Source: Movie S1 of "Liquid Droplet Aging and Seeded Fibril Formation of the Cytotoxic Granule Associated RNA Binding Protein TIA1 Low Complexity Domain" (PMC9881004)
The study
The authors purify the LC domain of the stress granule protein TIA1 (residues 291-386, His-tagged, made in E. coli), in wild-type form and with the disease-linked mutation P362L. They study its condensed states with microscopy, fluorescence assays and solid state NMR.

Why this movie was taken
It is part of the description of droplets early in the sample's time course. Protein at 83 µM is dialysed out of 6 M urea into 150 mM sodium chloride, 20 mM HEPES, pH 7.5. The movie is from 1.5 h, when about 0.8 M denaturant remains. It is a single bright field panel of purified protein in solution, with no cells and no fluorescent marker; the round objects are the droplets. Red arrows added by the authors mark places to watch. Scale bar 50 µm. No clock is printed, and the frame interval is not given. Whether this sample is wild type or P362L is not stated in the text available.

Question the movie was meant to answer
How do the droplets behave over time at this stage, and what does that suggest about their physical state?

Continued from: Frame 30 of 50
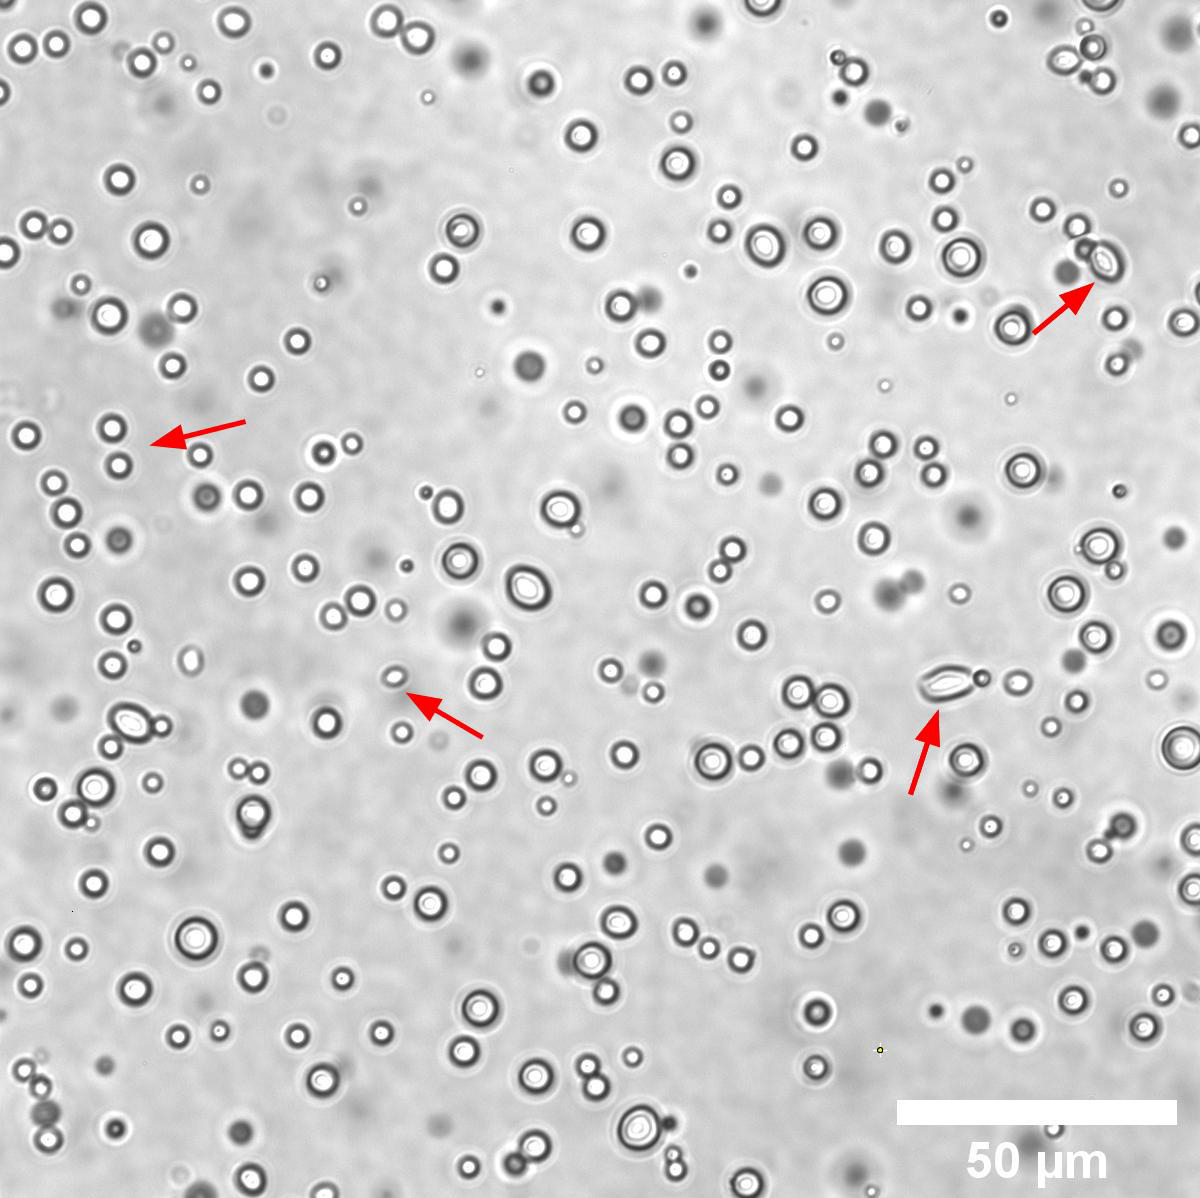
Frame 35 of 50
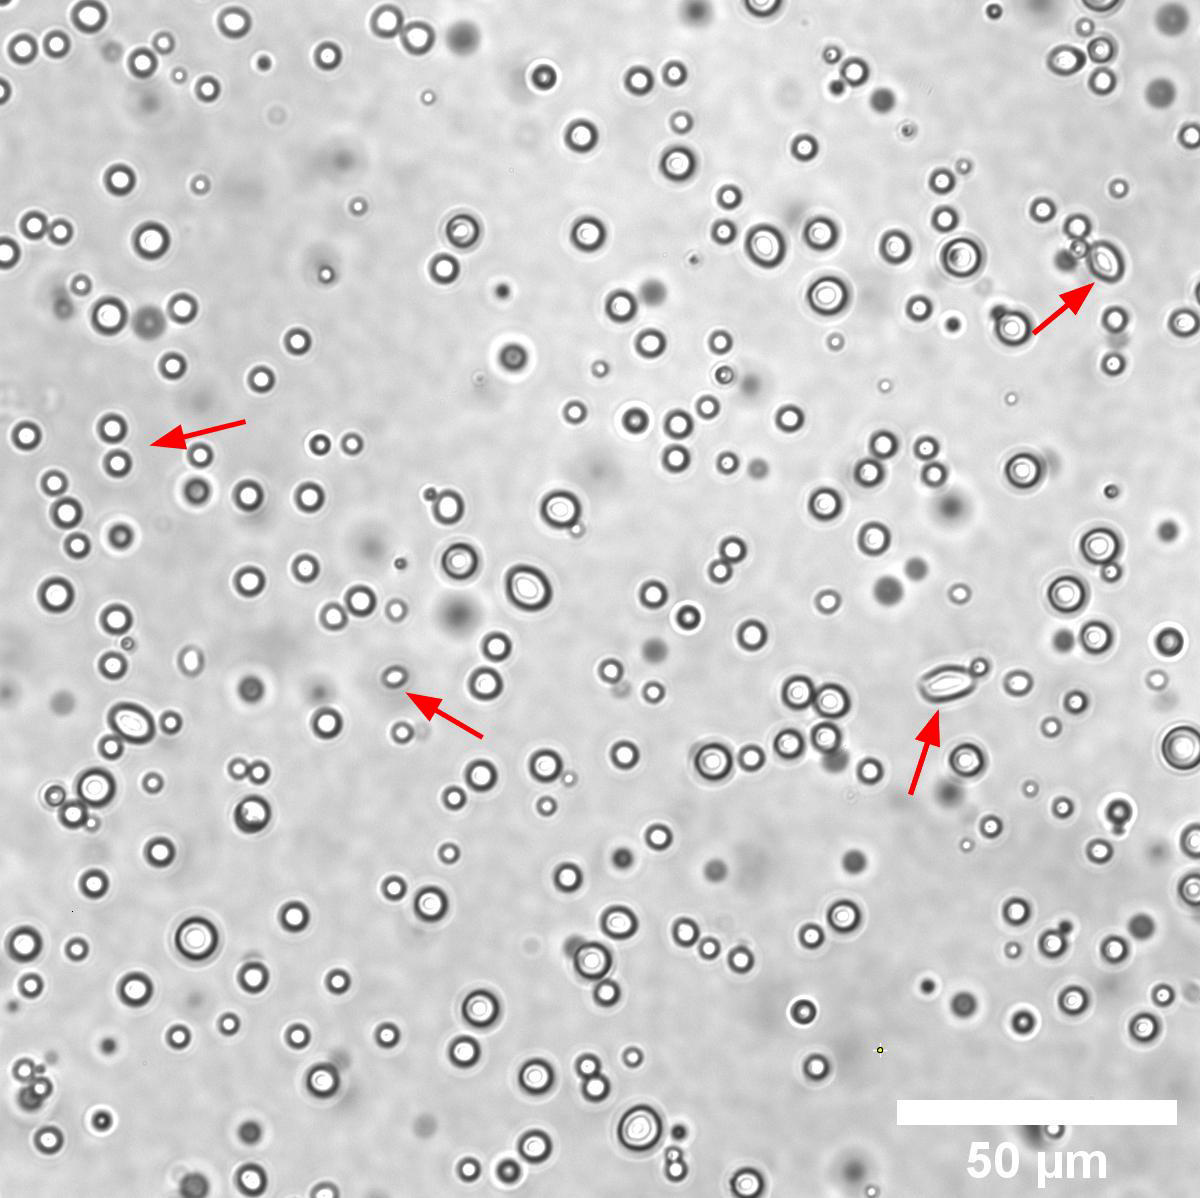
The condensed protein again shows no clear fusion, while suspended droplets keep arriving in the layer where the others rest and become fixed there. The round product of the left group shows this: its steps shrink from about 0.3 µm to well under 0.1 µm per frame, as though it now sticks to the floor, though only after rounding. That order of events fits the idea that early attachment leaves the other fused droplets oval. Several dark droplets now have bright centres, including small ones beside the upper-right oval and beside a large droplet toward the lower left, as expected if they are still settling.

The small droplet at the end of the lower-right oval shifts sideways around the tip and takes on a bright centre, so it is probably now near the oval's depth, yet it keeps its own outline. My earlier explanation that they sit at different depths therefore looks weaker; a remaining film of dilute solution could separate them, though local stiffening could also resist merging. Below the left trio, a dark droplet instead passes into a larger droplet's outline but stays visible, so depth overlap is likelier than coalescence.

The marked ovals hold their length. This quiet spell cannot distinguish slow film rupture from a gradual loss of fluidity.

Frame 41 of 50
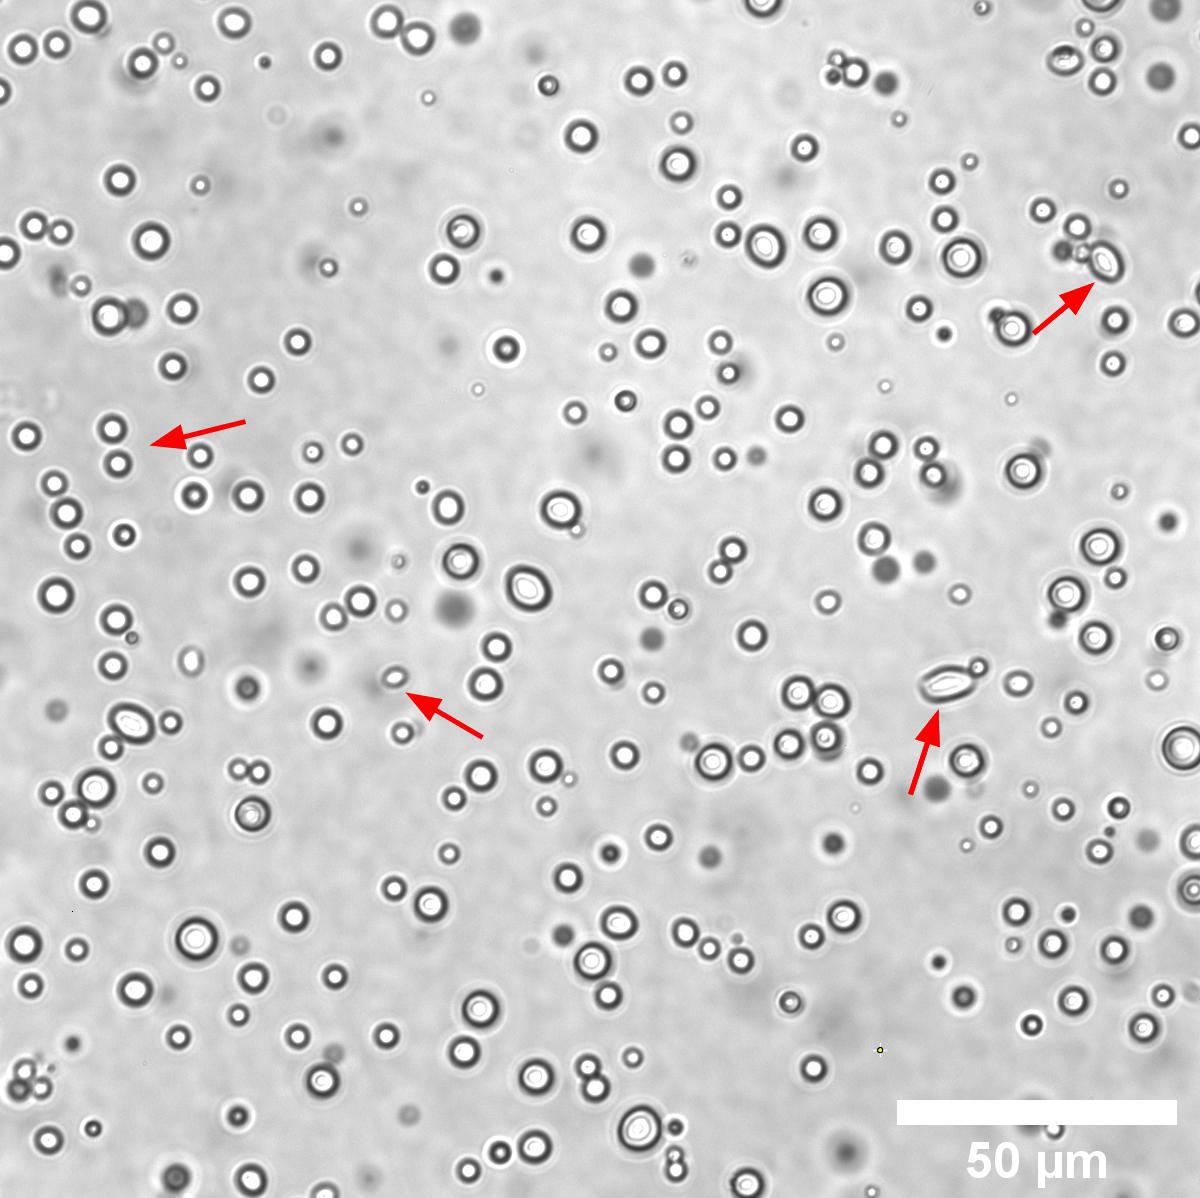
The condensed protein again forms no clear side-by-side fusion, and the cases where a partner vanishes from view look more like hiding than uptake. In the upper right, the dark spot inside a large round droplet disappears, but the large droplet has not grown; a small droplet has been creeping around its rim, so a partner passing beneath or centred in the outline is likelier than coalescence. Toward the lower left, the dark partner overlapping a larger droplet is no longer separately visible, and that droplet looks slightly wider and mottled inside, as it would with the partner stacked along the viewing axis. Merging cannot yet be excluded there.

The clearest hold-out is the small droplet at the end of the lower-right oval: it stays beside the tip, yet keeps its outline. It still jiggles by several tenths of a micrometre while attached droplets hardly move, so it is not firmly stuck to the floor; an unbroken film of dilute solution or a stiffened interface could keep it apart.

More suspended droplets gain bright centres, consistent with continued settling, while others slide beneath or over neighbours unmerged. The marked ovals do not shorten, so their arrest persists.

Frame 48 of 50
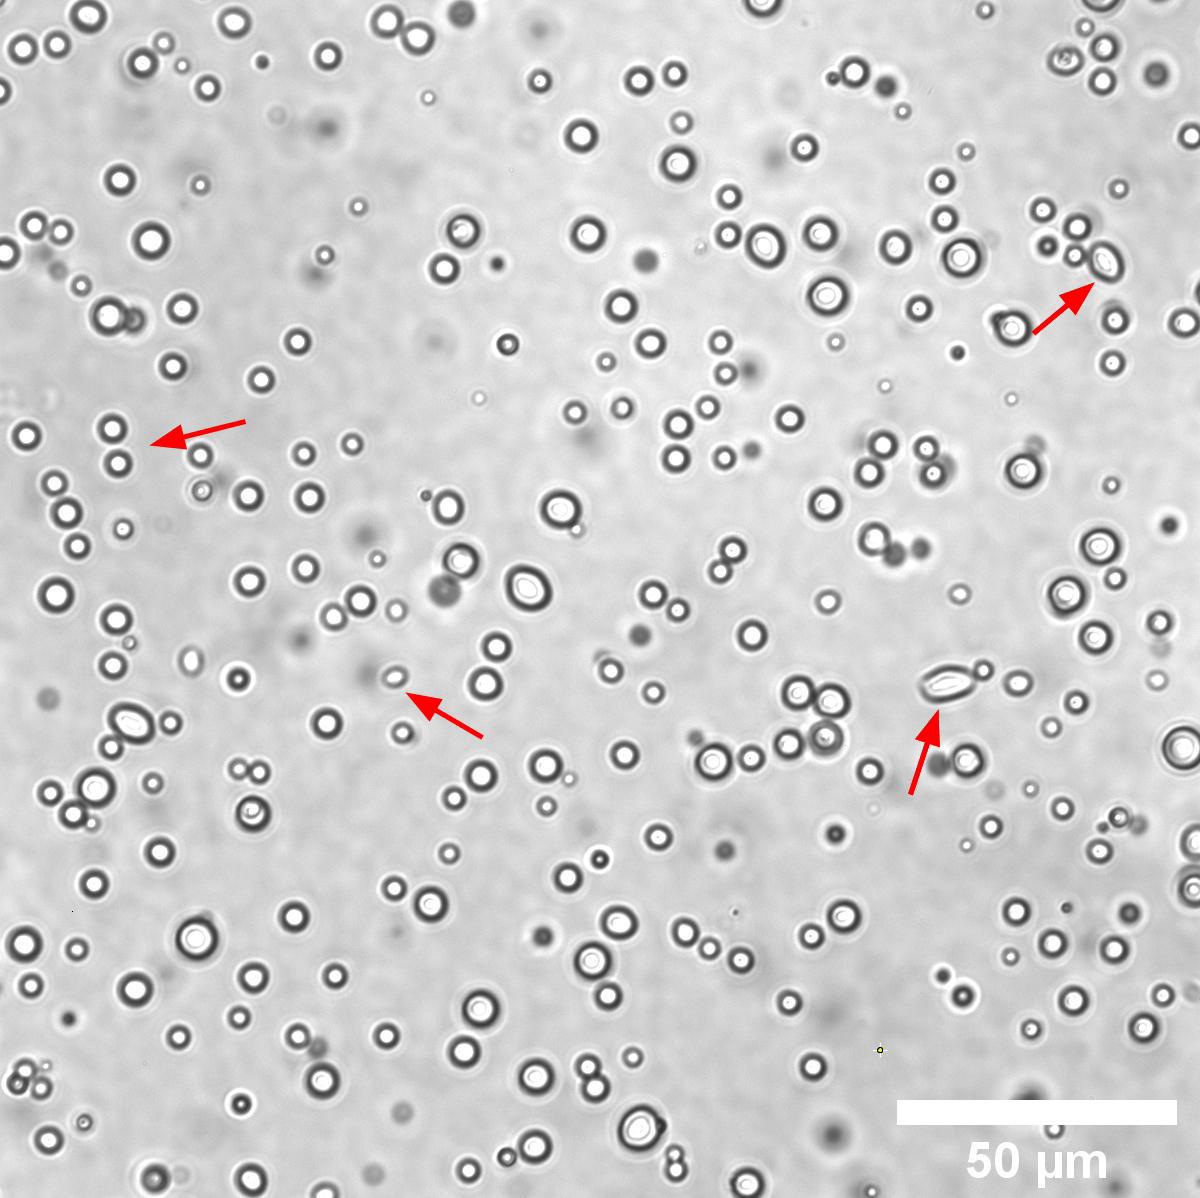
The condensed protein still forms no clear side-by-side fusion, but suspended droplets keep reaching the layer where others have settled, which creates new possible contacts. Beside the upper-right oval, two small partners move away from each other as the darker one gains a bright centre, so that cluster was loosely associated.

The two suspected uptakes look wrong. In the upper right, a small dark droplet reappears on the rim of the large one, so the earlier spot was probably this partner passing beneath. Toward the lower left, the large droplet returns to its earlier width of about 5.2 µm and keeps a crescent mark inside, so the hidden partner probably lies along the viewing axis without having merged. Small dark partners also lie across the edges of two large droplets, one near the upper-right arrow, where it has lingered for many frames, and one newly arrived at the bottom. Each leaves a visible bump, which could be early merging or overlap in depth.

The small droplet at the lower-right oval's tip shifts by about 1 µm and stays distinct, so it remains mobile and unfused. The three ovals remain arrested and the left pair stays separate, so adhesion and gradual stiffening both remain possible.

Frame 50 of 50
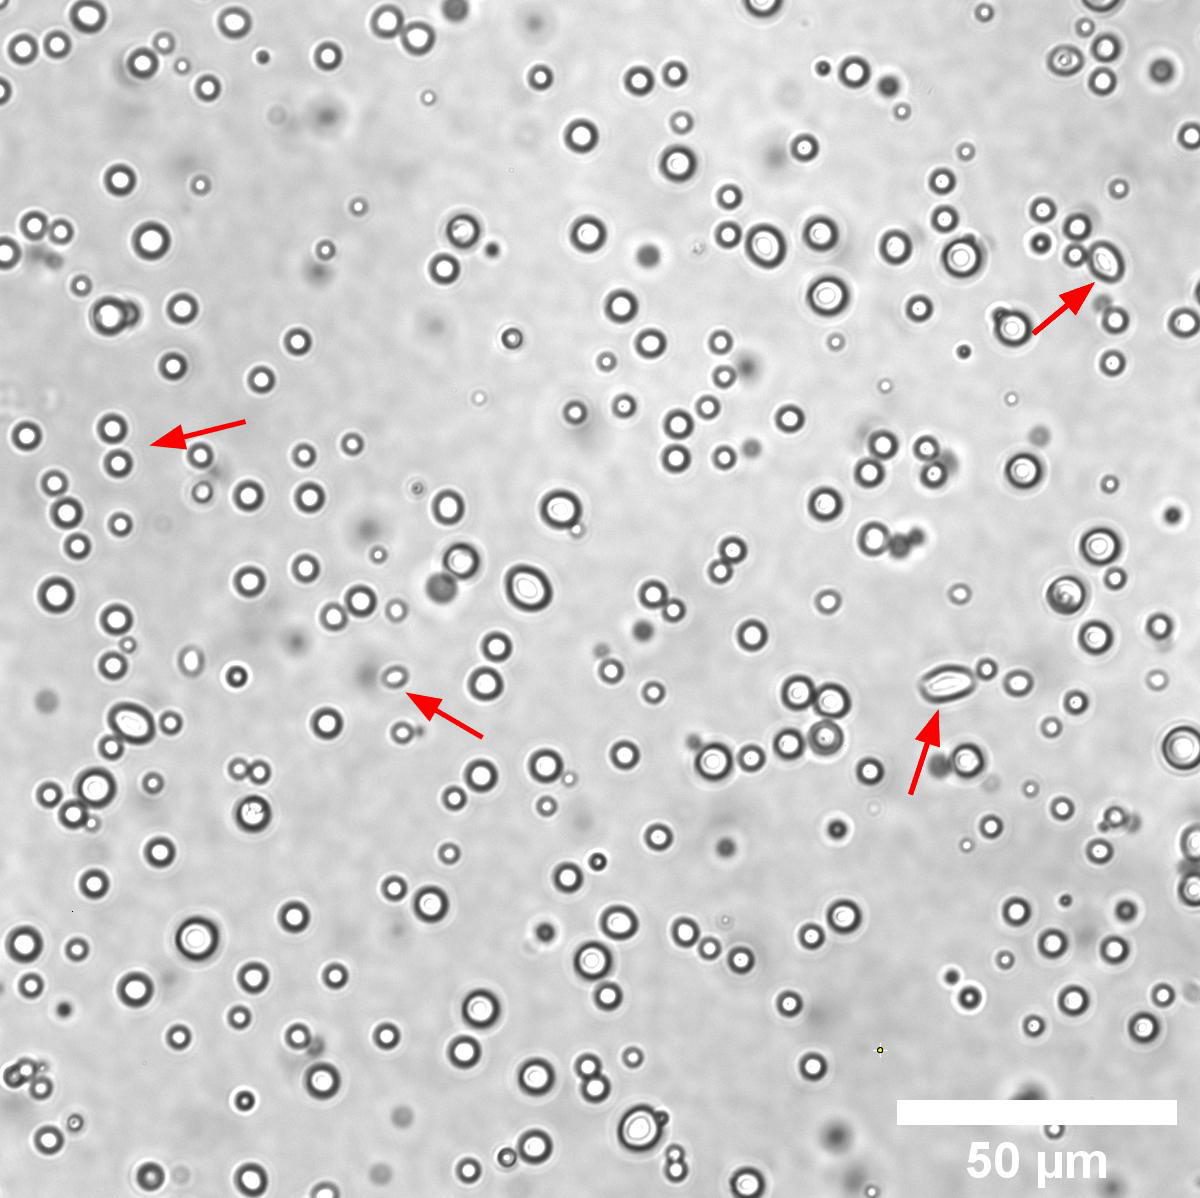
The condensed protein ends the movie without a new clear fusion, and these last frames show that several apparent contacts were loose. The small partners on the edges of the two large droplets, near the upper-right arrow and at the bottom, now have more distinct outlines, and the bottom one has shifted around the rim. My suggestion that those bumps were early merging therefore looks wrong. The large droplet toward the lower left is mottled again and has not grown, as expected if its hidden partner is still unmerged. Two dark suspended droplets right of centre draw together and touch, too late to show whether they merge.

The small droplet at the lower-right oval's tip stays distinct, perhaps with a slight gap, while all three marked ovals keep their shape and the left pair remains apart. The doublet that tumbled near the lower edge is still two touching droplets.

Overall, the early fusions and rapid rounding of some products show liquid-like protein at this stage. The arrested ovals probably reflect adhesion, because settled droplets are almost motionless, but local or gradual stiffening remains possible; measuring molecular exchange inside them, for example by photobleaching, could help separate the two.

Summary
The TIA1 low complexity domain, kept soluble by urea, condenses as denaturant is removed, probably through many weak contacts between chains. By 1.5 h it has already formed droplets, mostly 3 to 8 µm across. The frame interval is unknown, so timing is in frames. Suspended droplets drift and jiggle, then settle: sharply focused ones rise from about 135 to 196, and most of these hardly move, so they are probably stuck to the chamber floor. Small unmarked pairs coalesce by frame 6. The marked groups then fuse after different waits: the tiny middle pair at frame 12, the upper-right pair by 15, the lower-right pair between 15 and 16. In the left trio, the largest probably takes up one member by 15, and the other merges with a newcomer at 25 to 26. A bottom-edge pair joins at 21 and is nearly round by 28. The trio's mobile product rounds quickly, but the tiny, upper-right and lower-right products remain oval to frame 50. One touching doublet tumbles end-on, which looks like fusion, but reopens and never merges. After frame 26 no clear fusion appears, although droplets keep arriving.

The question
The movie answers this partly. At this stage droplets drift, meet, fuse and sometimes round up, so at least some of the protein is liquid-like. The best evidence is the neck filling at frames 15 to 19, the bottom-edge rounding at 20 to 28, and the trio product's rounding by frame 26. Three marked products stay oval through frame 50, so relaxation is incomplete or blocked. Adhesion to the floor is the likeliest reason, but high viscosity or stiffening is possible. In other condensates, pinning on slides is known to distort fusion kinetics (PMC10586374). Many close neighbours never merge, though depth overlap makes true contact uncertain. The random steps of suspended droplets, about 0.5 µm per axis per frame, suggest an interval of roughly one to a few seconds if the solution is water-like, but this is too rough to give a viscosity. The movie cannot compare wild type with P362L.

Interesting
Fused droplets fill their necks, then stop rounding (frames 16 to 50), whereas the mobile trio product rounds first and becomes fixed afterwards. This could mean adhesion pins the condensate's edge; settled droplets move about 0.03 µm per frame against 0.7 µm for suspended ones. I am fairly confident of the sticking, moderately that it causes the arrest; unequal partner sizes complicate the comparison. Fusion on passivated glass or in optical traps, with photobleaching of labelled protein in the ovals, would test it.

Marked pairs wait far longer than they take to join, and the tumbling doublet stays together for all 50 frames without merging. Film drainage, charge repulsion or a stiffer interface could be a barrier. I am fairly sure of the waiting, but not of the cause. Trapped pairs could be pressed together at different salt concentrations, with side-view imaging.

Clear fusions occur only up to frame 26. This may hint at ageing, but loss of the readiest pairs, sticking to the floor or chance is as likely; my confidence is low. Counting fusions per confirmed contact in longer, timed movies, alongside photobleaching at several ages, would test it.

